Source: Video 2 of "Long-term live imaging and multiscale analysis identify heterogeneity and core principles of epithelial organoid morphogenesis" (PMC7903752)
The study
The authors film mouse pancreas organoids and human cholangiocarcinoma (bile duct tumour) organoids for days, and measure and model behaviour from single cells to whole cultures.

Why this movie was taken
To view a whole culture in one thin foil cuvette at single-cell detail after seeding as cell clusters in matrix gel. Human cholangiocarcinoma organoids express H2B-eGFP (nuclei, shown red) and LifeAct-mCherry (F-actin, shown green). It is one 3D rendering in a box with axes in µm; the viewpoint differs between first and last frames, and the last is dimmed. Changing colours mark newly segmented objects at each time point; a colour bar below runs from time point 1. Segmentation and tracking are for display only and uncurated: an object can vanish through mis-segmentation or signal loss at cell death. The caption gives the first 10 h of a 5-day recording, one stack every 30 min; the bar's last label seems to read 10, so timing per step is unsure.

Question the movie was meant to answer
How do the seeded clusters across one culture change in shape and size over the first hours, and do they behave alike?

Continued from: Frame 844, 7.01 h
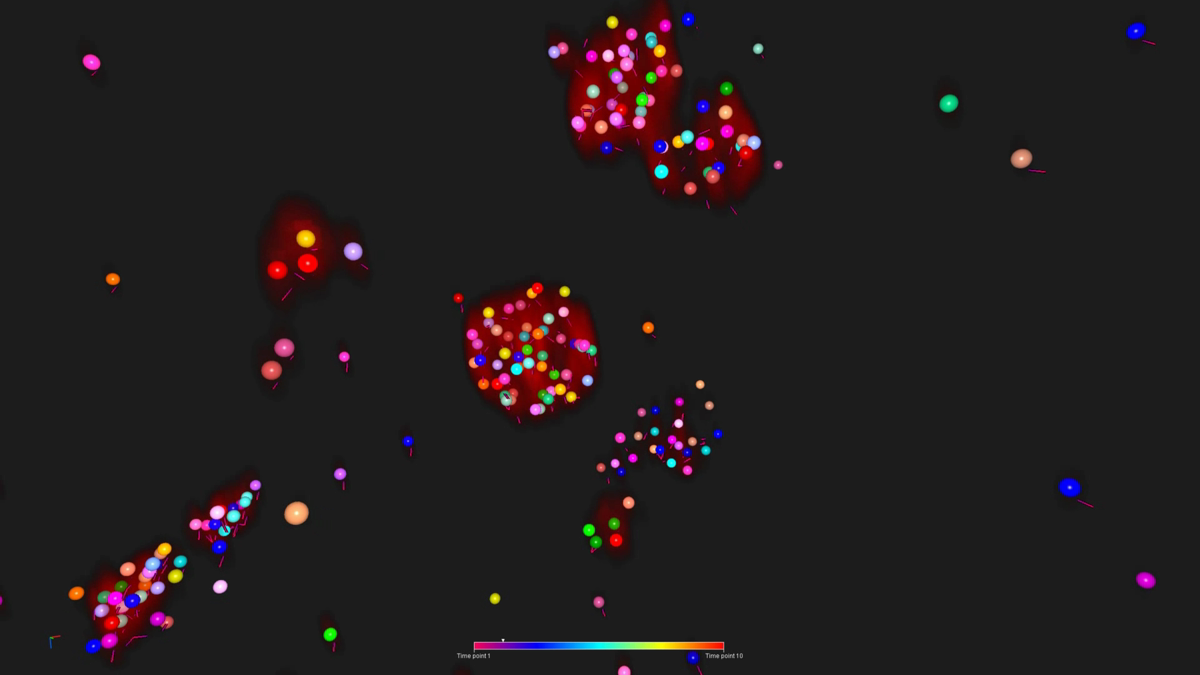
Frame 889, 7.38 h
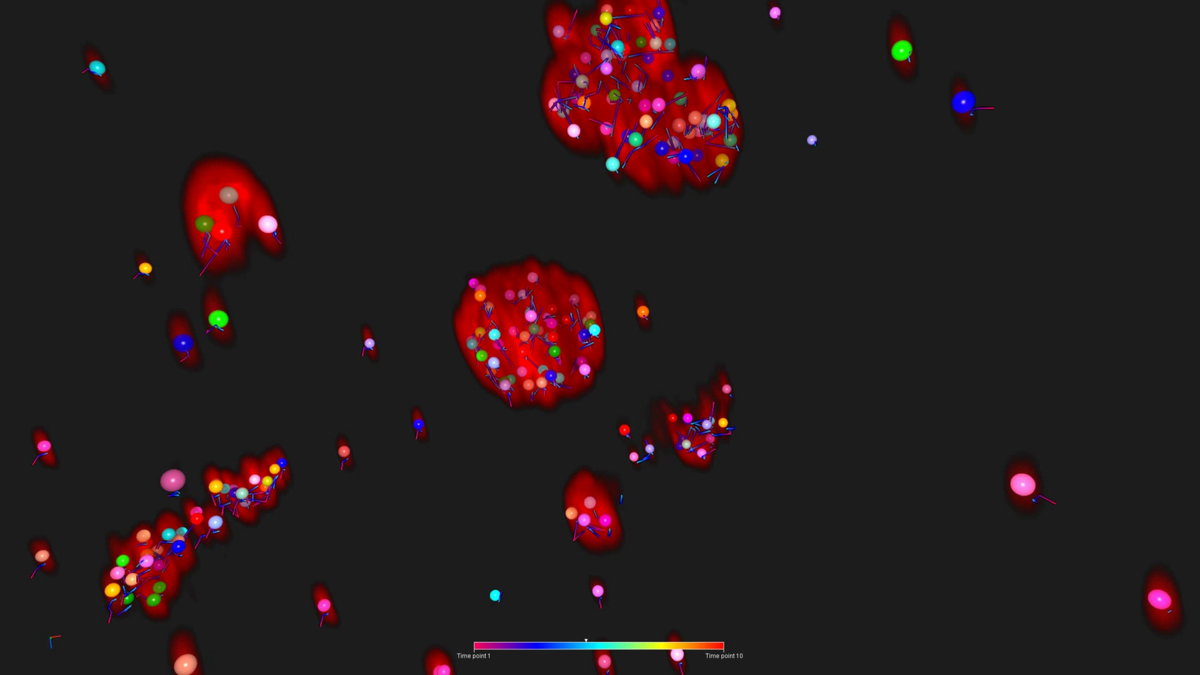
The cells inside clusters begin to rearrange while isolated nuclei nearly stop moving. As playback advances from about time point 2 to 5, lone nuclei keep trails made mostly of their early segment, whereas nuclei in the two-lobed, round and irregular bodies add later segments that bend and point in different directions. Gel settling or drift therefore seems largely confined to the first steps; the later movement is probably cells shifting against neighbours as contacts and cortical tension tighten, although tracking errors in crowded nuclei could mimic this.

The round cluster's nuclei show no clear net spreading, consistent with strong swelling coming later. Its larger H2B outline mostly follows the fade-in and shared blur, which stretches lone nuclei the same way. The two lobes now look broadly continuous, favouring one compacting fragment, though rotation may hide the cleft. The elongated group stays drawn out, and the lone nucleus crossing it emerges on the other side, so it passes in front rather than joins.

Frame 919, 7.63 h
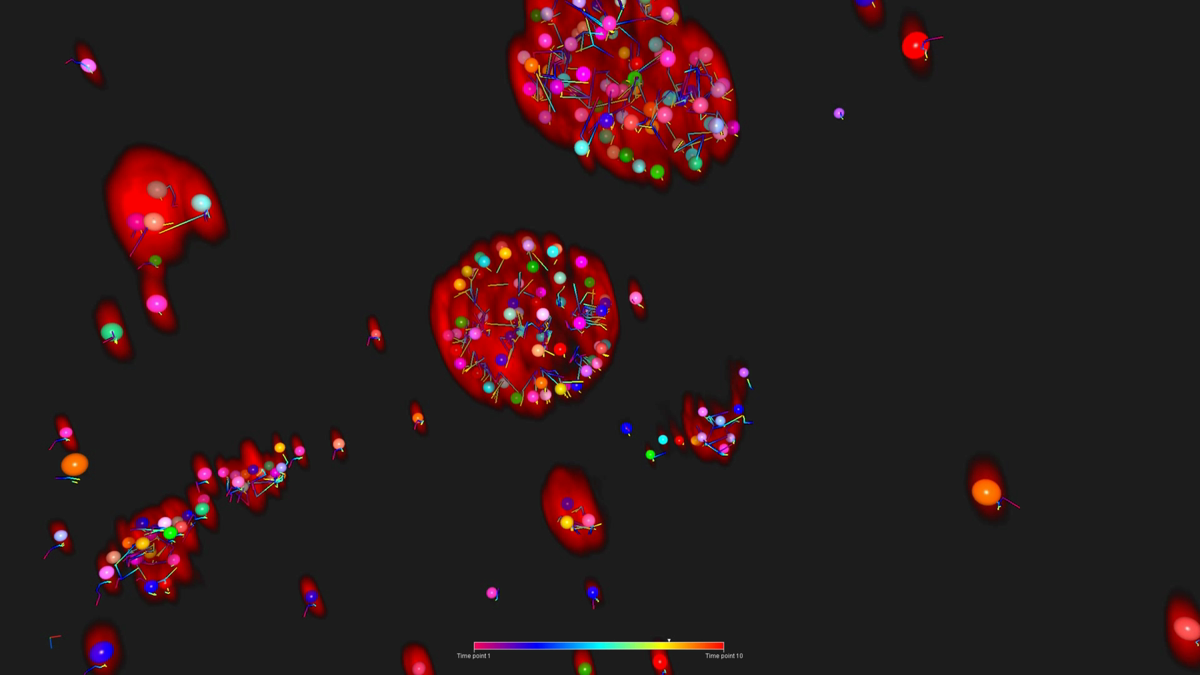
The round cluster now swells in earnest. As playback moves from time point 5 to 8, it becomes roughly a fifth wider and equally taller, in jumps of about 5 to 7% at each step, while nearby lone nuclei keep their spacing to within a few percent, so magnification explains little of this. Most growth comes after time point 6. If it is spherical, its volume rises by about 70%, too fast for division; dark gaps open in the H2B signal as nuclei separate, fitting a wall stretched around a filling lumen, though the cavity remains unproven.

The two-lobed body also broadens, by roughly a tenth, and smooths. The elongated group remains irregular, perhaps leaky or unsealed.

The lone nucleus apparently joined to the few-marker body by a stalk probably just overlaps it as the view turns: its track shows no long movement toward the body.

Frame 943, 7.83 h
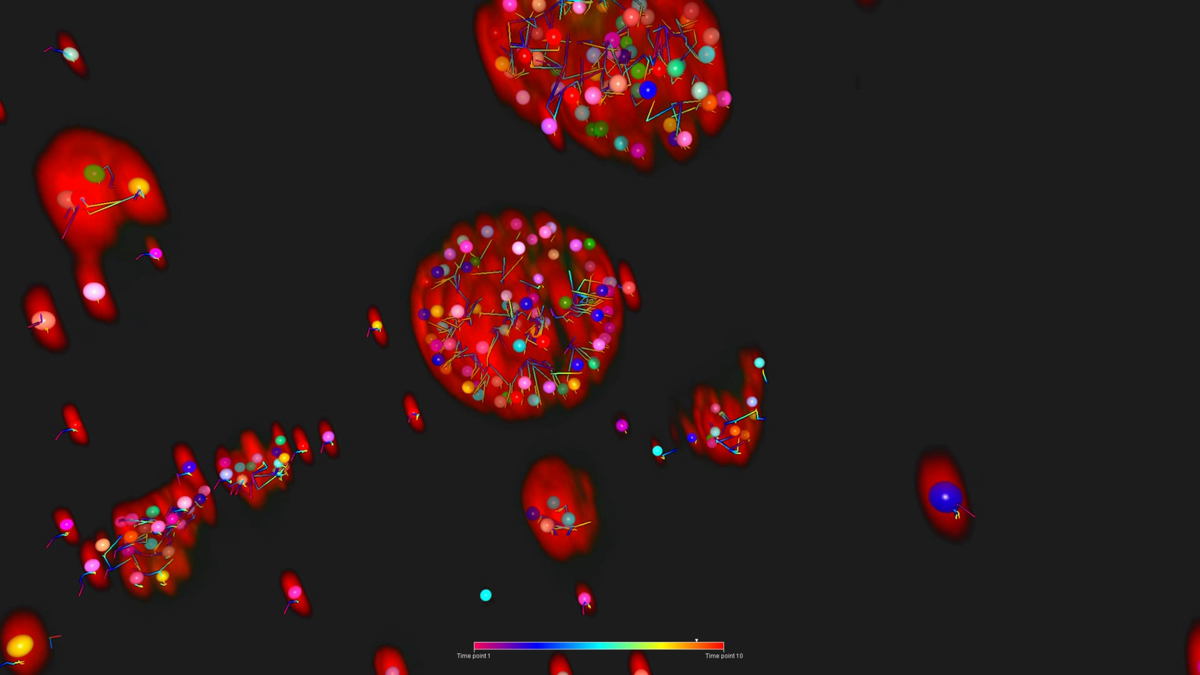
The round cluster is still swelling at much the same pace. As playback passes from time point 8 to 9, it widens by roughly 7% in one jump, while isolated nuclei barely shift; the rest of its enlargement is the view moving in. A smaller step, of about 4 to 6%, in the large two-lobed body suggests that it too is still expanding, and both agree with the growth at this stage in the cluster seen earlier. Continued fluid entry would fit, and a dark cleft persists between nuclei, but a lumen remains unproven. The elongated group stays irregular.

The few-marker body loses a marker while its H2B signal persists, which points to mis-segmentation rather than death. Its long zigzag track is probably an identity swap between crowded nuclei. A small nucleus over the neck separates as the view turns, so it merely overlapped, but the stalked nucleus stays joined, making my overlap explanation less certain: real contact or blur bridging them is possible.

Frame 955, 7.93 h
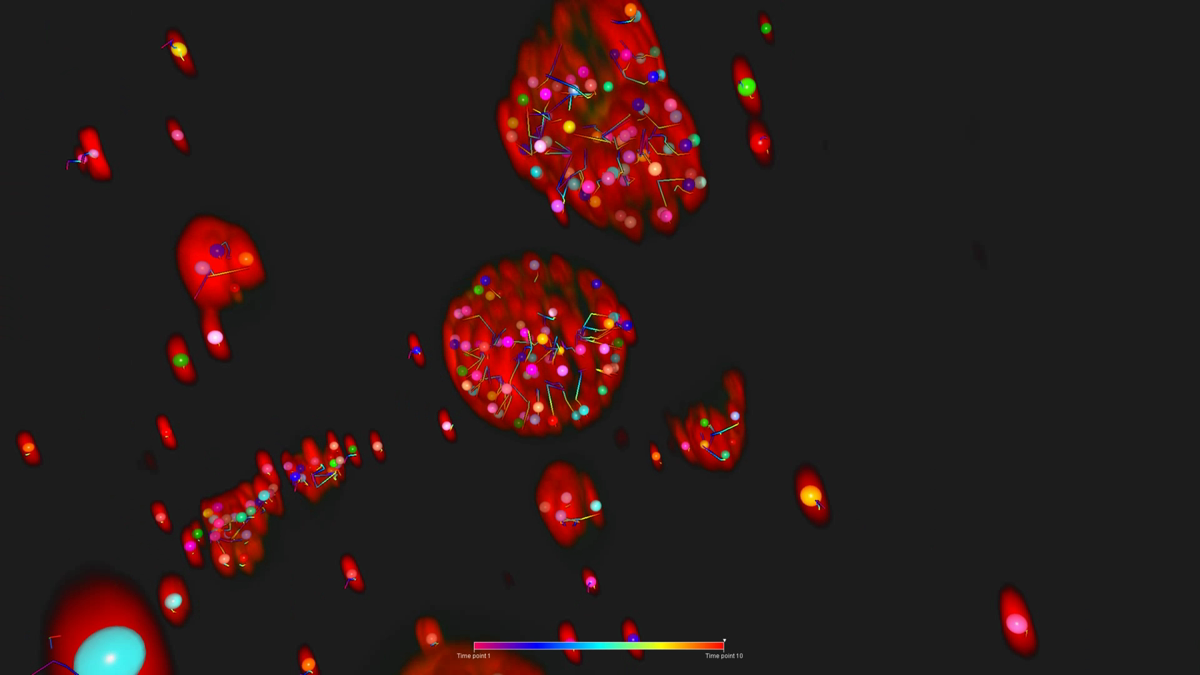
The round organoid is still swelling at the end of the recorded sequence. As playback steps from time point 9 to 10, its outline widens by about 3 to 6%, perhaps a sixth more volume if it is spherical, while lone nuclei nearby barely change in size or spacing. After that the view only pulls back, so the later shrinkage is not deflation. This step is no larger than the earlier ones, so a plateau may be near but is not shown; continued fluid secretion into a sealed lumen would fit, and dark gaps persist between its nuclei. The two-lobed body broadens slightly too, whereas the elongated group and the small hooked cluster hardly change, so swelling remains cluster-specific.

Many tracks and markers vanish at once while H2B signal remains, pointing to failed segmentation rather than mass death. Two faint specks also lose their markers, leaving barely visible H2B; dying cells or signal below threshold could explain them.

The stalked nucleus stays joined to its body as the view shifts, so contact or very close apposition now seems likelier than my overlap explanation.

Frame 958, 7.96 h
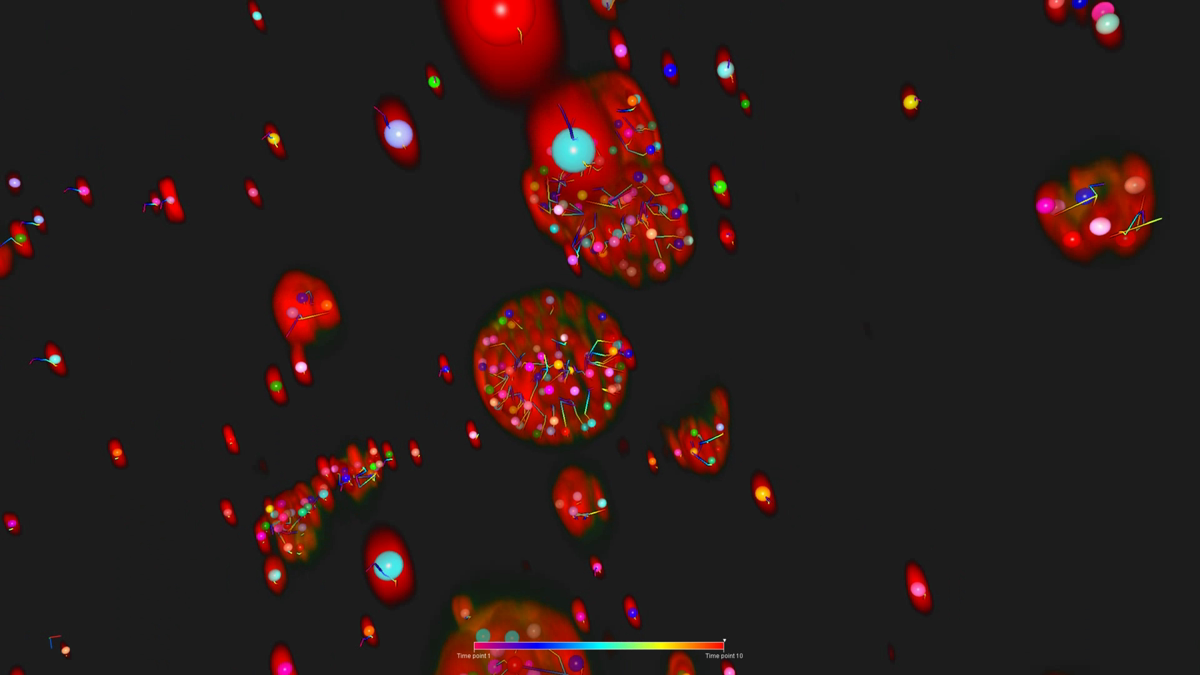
The organoids have reached the end of the recorded hours, and no culture time passes here: nuclei keep their arrangement and tracks while the view pulls back. The round organoid narrows by about the same fraction as the distances between lone nuclei nearby, so it is not deflating.

The LifeAct rendering seems to be returning, which is not new actin assembly. Faint F-actin signal now edges the round, two-lobed and irregular bodies and fills some spaces between their nuclei. Those dark gaps, which I had read as fitting a stretched wall, are therefore at least partly cell cortex and contacts, and are weaker evidence for a lumen than I suggested. The elongated group also carries actin, so its failure to swell is not explained by lacking it; poor sealing remains possible.

Lone nuclei show no clear actin coat, even those close to the viewer, which fits nuclear remnants or weakly labelled single cells. The few-marker body shows little actin too, so it may be a less organised clump, though its bright H2B could mask it.

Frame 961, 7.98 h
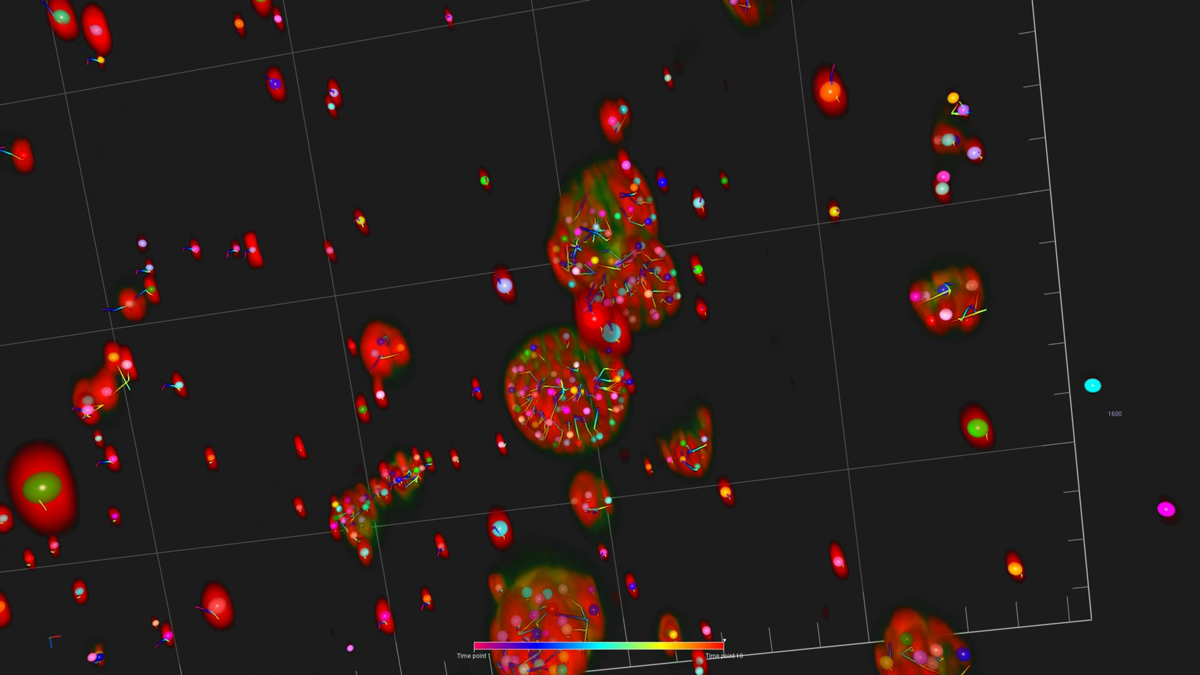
The organoids show no further growth here: the sequence is still at time point 10, and nuclei keep their tracks and arrangement as the view pulls back. The round organoid and the spacing of lone nuclei both narrow by about a fifth, so it is not deflating. The bright body now bridging it to the two-lobed one is a pair of nearer H2B objects sliding across the line of sight, not a fusion.

As that pair moves aside, it uncovers the upper lobe, where LifeAct streaks run through the nucleus-poor middle. I earlier suggested an early lumen there; the gap now looks at least partly actin-rich. In other epithelia, dense F-actin lines the apical surface facing a lumen, but stacked cell contacts would look the same at this blur.

Even as the actin rendering strengthens, lone nuclei gain no clear coat, which further favours remnants or weakly labelled cells. The few-marker body shows only a faint actin edge near its notch, and its stalked nucleus stays joined.

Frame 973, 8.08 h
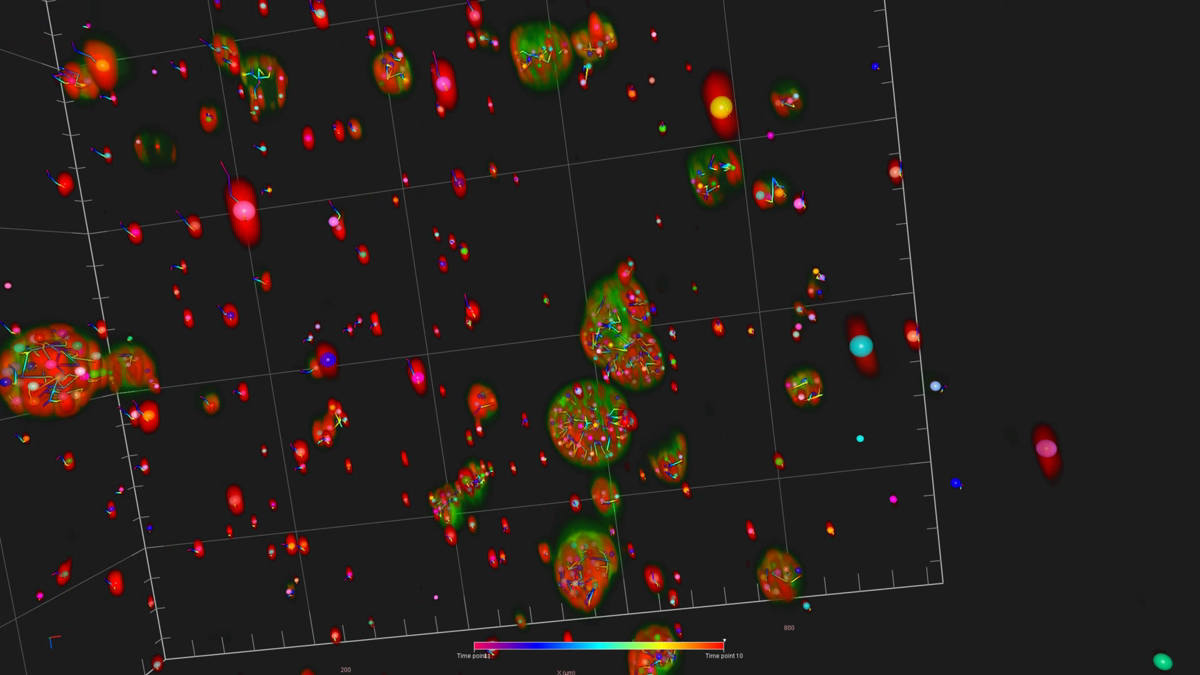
The organoids do not grow or shrink here: culture time stays at time point 10 while the view pulls back, and the round organoid narrows by about as much as the reference grid, roughly 30%. A dark gap now separates it from the two-lobed body as the bright H2B pair slides onto its flank, which supports overlap rather than fusion.

The wider view shows how mixed the culture is after the same hours. LifeAct covers much of the round and two-lobed organoids, but no hollow centre is resolved. At the culture's edge, a large many-nucleus body abuts or overlaps a smaller actin-rich one. One small body has LifeAct but little H2B signal, perhaps from uneven reporter expression or lost nuclei.

My statement that lone nuclei lack actin needs an exception: at least one single-marker object has a faint LifeAct edge, so some may be intact cells. Many lone nuclei here share similar hooked trails, again favouring gel or sample drift over crawling.

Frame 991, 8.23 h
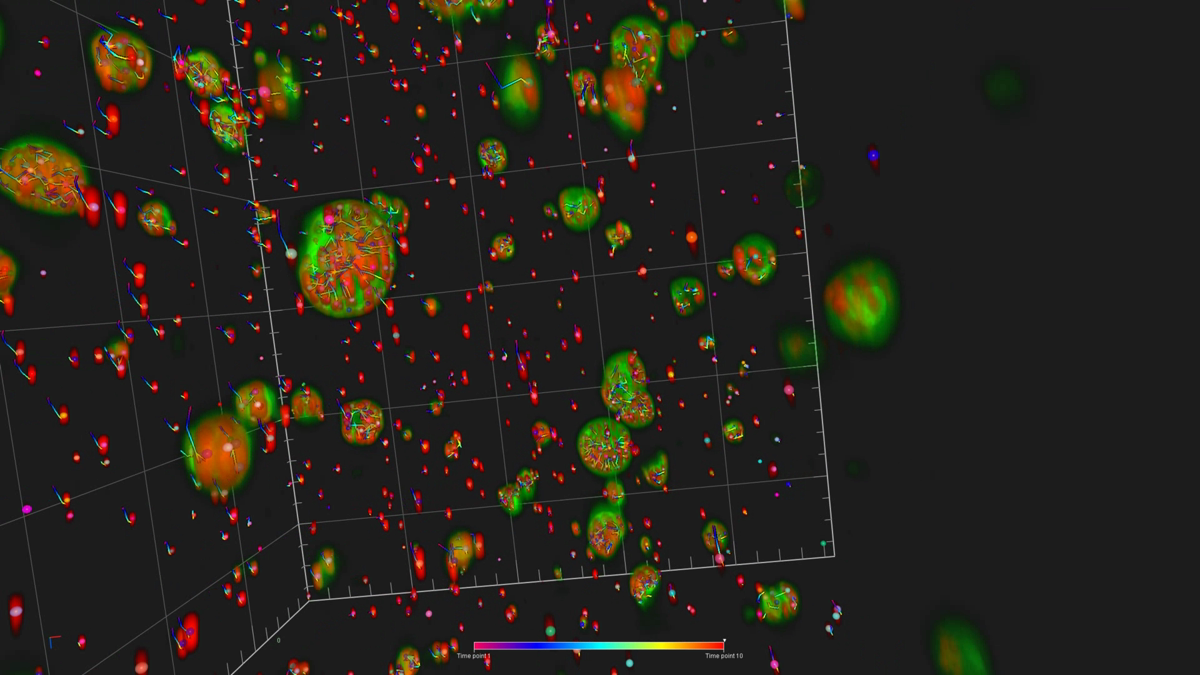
The culture stays at time point 10, so these organoids neither grow nor shrink; the round one and the reference grid both narrow by about a third as the view pulls back.

The wider view adds a much larger organoid, its visible surface covered by dozens of nuclei, whereas many nearby bodies contain only a few. Starting cell number therefore probably contributes to the unequal sizes, alongside fluid uptake. Its LifeAct is strongly one-sided, with a bright patch on one flank and strands between nuclei elsewhere. Other organoids are brightest on different sides, which argues against light loss along one direction and suggests uneven reporter expression or local actin enrichment. A smaller round body has nuclei around an actin-containing middle, a candidate for an apical surface facing a lumen, though still unproven.

The large body and actin-rich neighbour I described as abutting or overlapping only overlapped: the smaller passes across and reappears on the other side with a gap. Lone nuclei across this wider field share similarly hooked trails, again favouring drift.

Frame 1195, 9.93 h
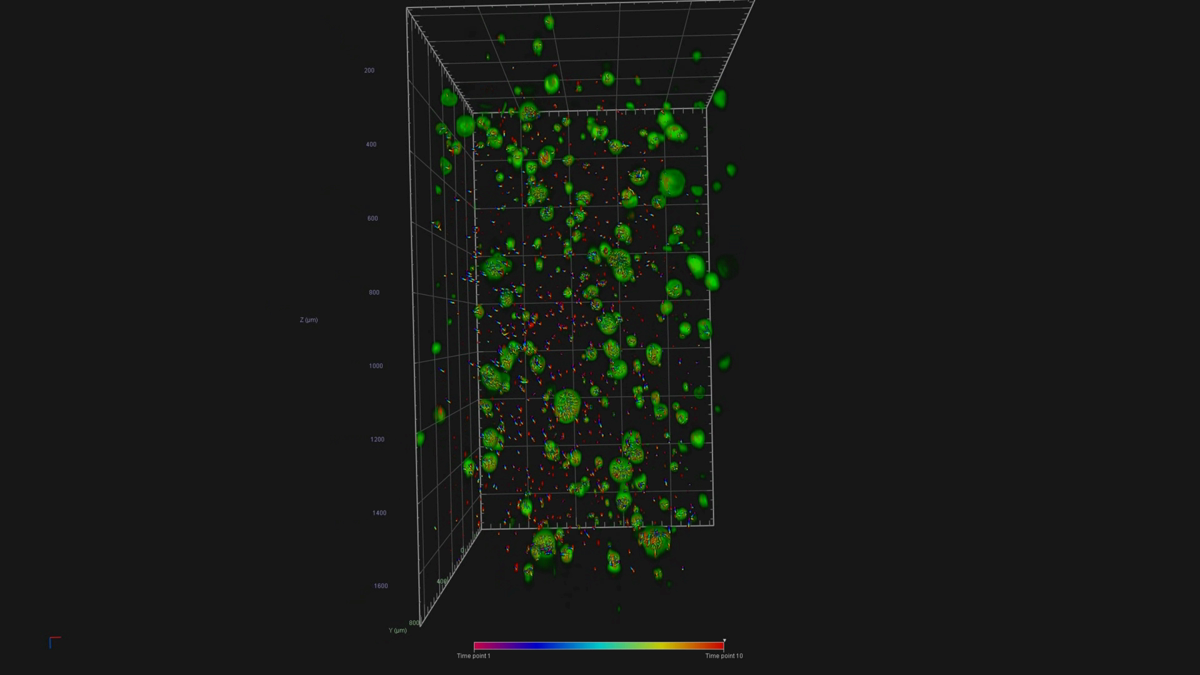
The organoids show no further change: culture time stays at time point 10 while the view pulls back, and the final dimming of F-actin and nuclei together is a fade-out, not reporter loss or death.

The whole culture answers the question at population level. Most bodies are now compact or rounded, unlike the many bean-shaped fragments at the start, yet sizes still range from few-cell clumps to an organoid roughly 100 µm across. Large and small ones sit side by side throughout the gel, so a gradient in nutrients or stiffness does not obviously set size; starting cell number, sealing and probably fluid secretion fit better. Some touching groups remain lobed, and clusters stay dispersed, with no sign of widespread fusion.

Lone nuclei are densest in the middle and lower gel, with similar trails locally, as drift would give. Some bodies near the edges show LifeAct but few tracked nuclei, so their growth is poorly sampled. Compaction therefore looks widely shared and swelling individual, while lumens remain unproven.

